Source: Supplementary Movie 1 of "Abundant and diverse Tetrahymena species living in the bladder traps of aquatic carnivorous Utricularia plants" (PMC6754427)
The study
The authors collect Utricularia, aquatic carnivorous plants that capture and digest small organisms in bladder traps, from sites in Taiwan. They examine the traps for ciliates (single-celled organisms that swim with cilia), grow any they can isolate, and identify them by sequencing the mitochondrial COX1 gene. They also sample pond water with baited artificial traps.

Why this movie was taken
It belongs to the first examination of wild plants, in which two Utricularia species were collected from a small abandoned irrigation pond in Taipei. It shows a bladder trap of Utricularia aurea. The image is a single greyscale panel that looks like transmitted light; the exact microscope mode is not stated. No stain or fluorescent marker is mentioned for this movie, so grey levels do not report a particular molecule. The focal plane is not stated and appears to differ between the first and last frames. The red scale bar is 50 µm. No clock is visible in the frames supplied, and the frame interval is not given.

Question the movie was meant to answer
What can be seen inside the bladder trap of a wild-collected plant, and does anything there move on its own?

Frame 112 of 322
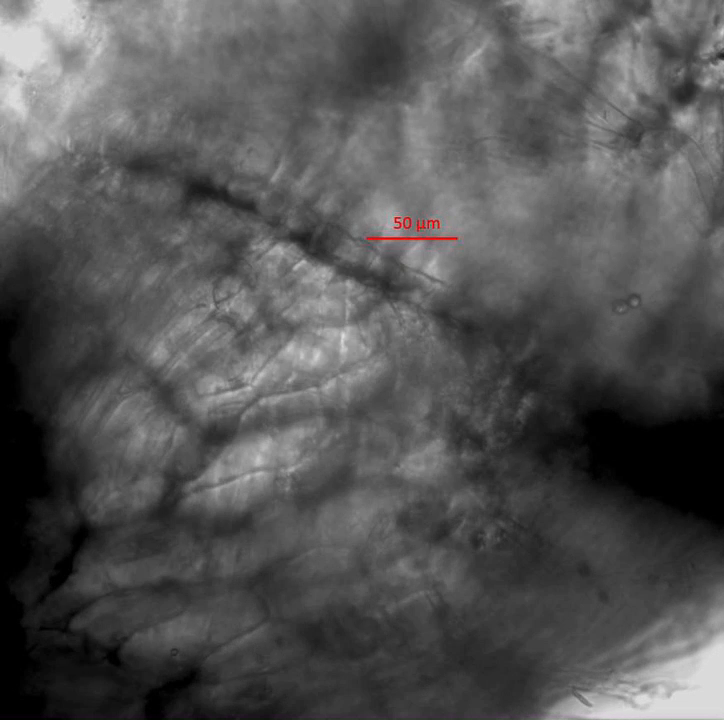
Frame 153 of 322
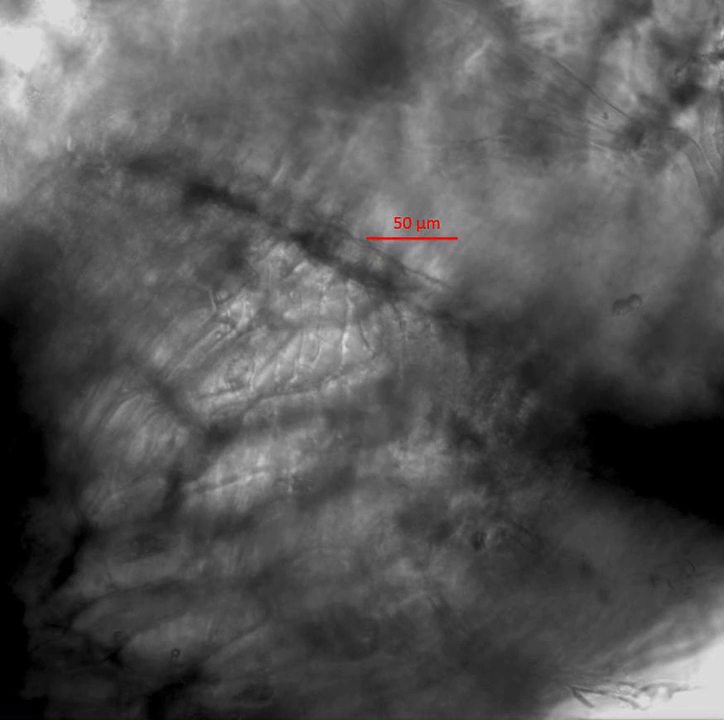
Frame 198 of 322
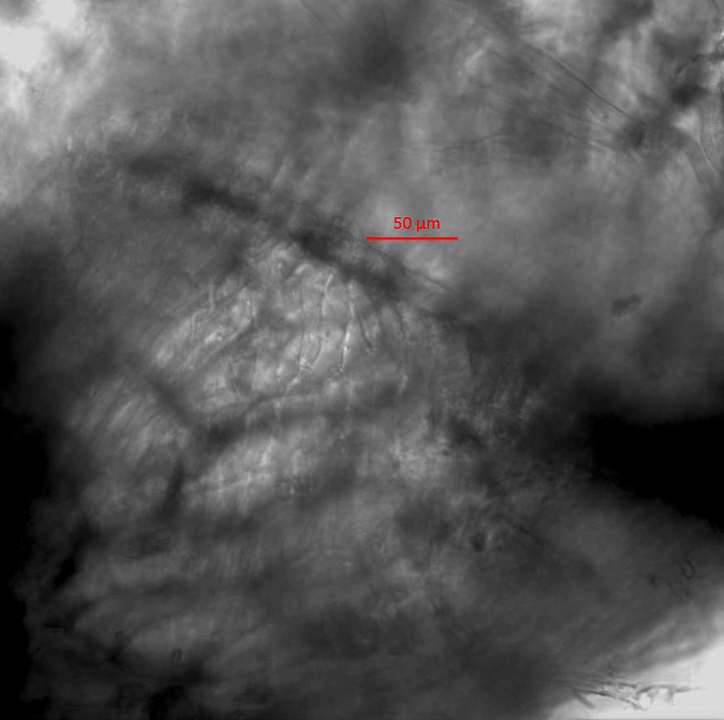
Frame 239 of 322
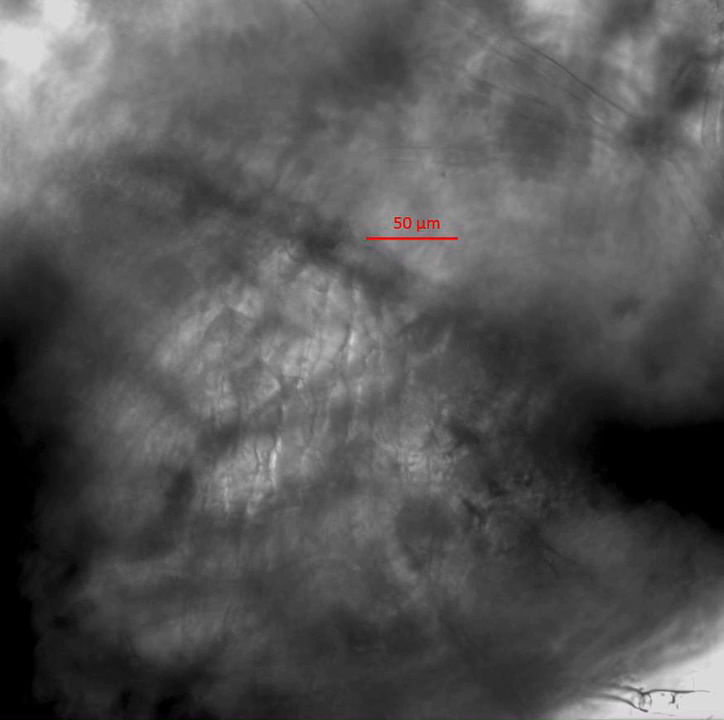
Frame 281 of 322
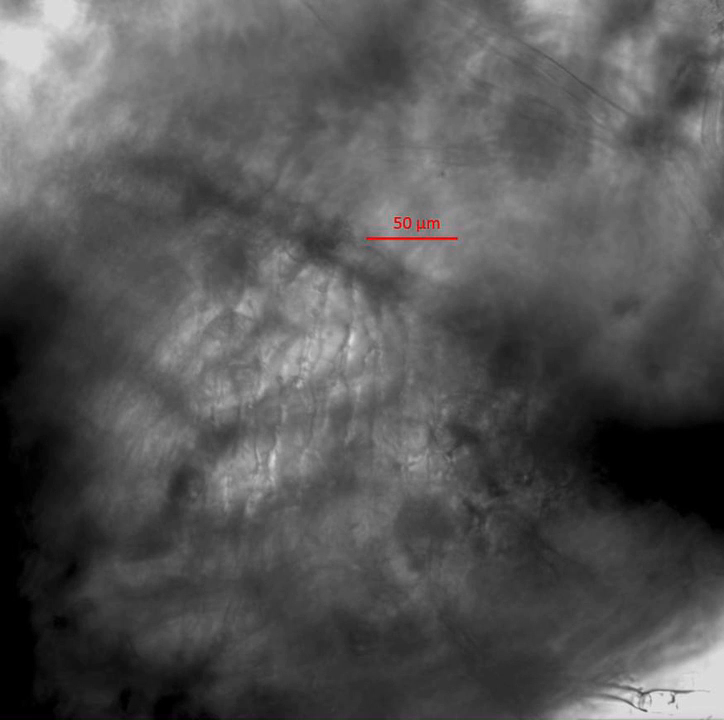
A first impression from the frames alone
One pocket among the gland arms is occupied again and again. Seen: a grainy body about 15-20 µm across changes texture in nearly the same spot from about 138 to 202, darkening to a crescent near 184-202, then is hard to see by 211. Angular or grainy bodies occupy about the same pocket again at 239 and about 257-285. Inference: either one organism lingers and turns in place, or this is a preferred site, for example where gland arms form a pocket holding bacteria or secretion. The notes treat these as separate changes; the repeated use of one site is the new point. Identity between visits is not proven, and focus steps occur near 211-230.

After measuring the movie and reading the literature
One trap pocket is reused, preference not shown
In one bladderwort trap, moving ciliate-like bodies disturb the same gland-arm pocket during both usable stretches of the film, but neighbouring spots are just as busy, so the film cannot tell a favoured spot from ordinary milling about.

What could not be tested comes first. One trap, two focus intervals and 28 image updates cannot show that ciliates prefer a pocket; nothing reports bacteria or secretion; no body can be followed across the refocusing at 215-239. The one test of preference that could be run is inconclusive.

What is seen is narrower than the first reader's account. The movie holds many repeated frames, and six refresh updates with no scene change give a baseline. Against that, the pocket is active in 22 of 28 updates: 13 of 14 before refocusing and 9 of 14 after. So repeated activity is real.

The 'grainy body' is a mixture. From 138 to 153 the patch is quiet in all three updates, and its texture is already there at frame 113 (0.89 match), as stable as nearby tissue. I infer fixed tissue or debris, although shading over it does change at 121-138. From 153 to 209, however, the patch changes in 9 of 9 updates, at 3 to 16 times the tissue control, while bodies run in from the upper left. This could be one cell turning in place or several passing; the film cannot say. After refocusing, the patch is active in only 4 of 14 updates, mostly before 256; later motion lies elsewhere in the pocket, and one body leaves down and to the right.

Is the pocket special? Among equal-sized lit windows it ranks at the 95th percentile first, the 88th second and the 98th jointly, which favours reuse. But one separate area equals or beats it in the first interval and three in the second, and an upper-left area beats it jointly. Activity maps overlap 1.4-1.9 times a random-shift expectation, with p from 0.04 to 0.25; only 2 of 9 settings fall below 0.05. The pocket was also picked after looking.

The source paper states that Tetrahymena-like ciliates swim inside these traps, and captions this movie so; its text and the figures opened give no positions. The nearest other paper I opened finds tens to hundreds of ciliates per trap in U. reflexa, so frequent crossing of any gap is expected; another shows Tetrahymena staying near bare surfaces. The companion movies cannot test the point.

Verdict: ordinary milling among gland arms with some pausing, about 60%; one lingering cell at 153-209, about 22%; a preferred site, about 13%.

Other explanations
(a) One ciliate lingers and turns in place for part of the time: for, 9 of 9 active updates at 153-209 at nearly one spot; against, 0 of 3 at 138-153, and bodies cross there, so a succession is equally possible. About 0.22, for 153-209 only.
(b) A truly preferred site (bacteria, secretion, shelter): for, joint 98th percentile and up to 1.9-fold overlap; against, p mostly above 0.05 (7 of 9), an upper-left area scores higher jointly, and the pocket was chosen after seeing the movie. No marker for bacteria or secretion. About 0.13.
(c) Focus, codec or lighting only: for, sparse updates, refocusing, mild 4-px block pattern; against, patch change at 153-209 is 3 to 16 times that of tissue in the same update and over ten times the null. About 0.05.
Visibility bias (lit gaps show bodies best) may add to any of these; the comparison used lit windows, but depth was not matched.

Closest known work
Nearest opened beyond the source: PMC6297986 (passages): U. reflexa traps hold tens to hundreds of ciliates each, grazing bacteria; same crowded traps, different plant, and no dwell sites in the passages read. PMC8622496 (passages): Tetrahymena pyriformis gathers at solid and air surfaces; same staying at surfaces, but a chamber without glands. PMC6754427 (opened): same movie, swimming only. PMC6284593 and PMC3794946: abstract openings only, ciliates sliding along or trapped at interfaces. Left as new: only the unproven possibility of repeated pausing at one gland-arm pocket. Searches 21, 22, 28 and 29 showed no title or opening reporting it.

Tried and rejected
My earlier statement that reuse is no more than chance was too strong: p depends on settings (0.04-0.25) and the pocket ranks 98th percentile jointly among lit windows. My earlier statement that bodies reach the pocket only after 153 was wrong: part of the box is active at 121-148. Median subtraction left ghosts, so consecutive differences were used. Texture correlation alone is confounded by slow focus drift, so change counts were added. Block edges are weak; whole-frame drift negligible. Motion maps of the other movies were dominated by stage movement, zoom or free swimmers. Identity tracking was not attempted: updates too sparse.

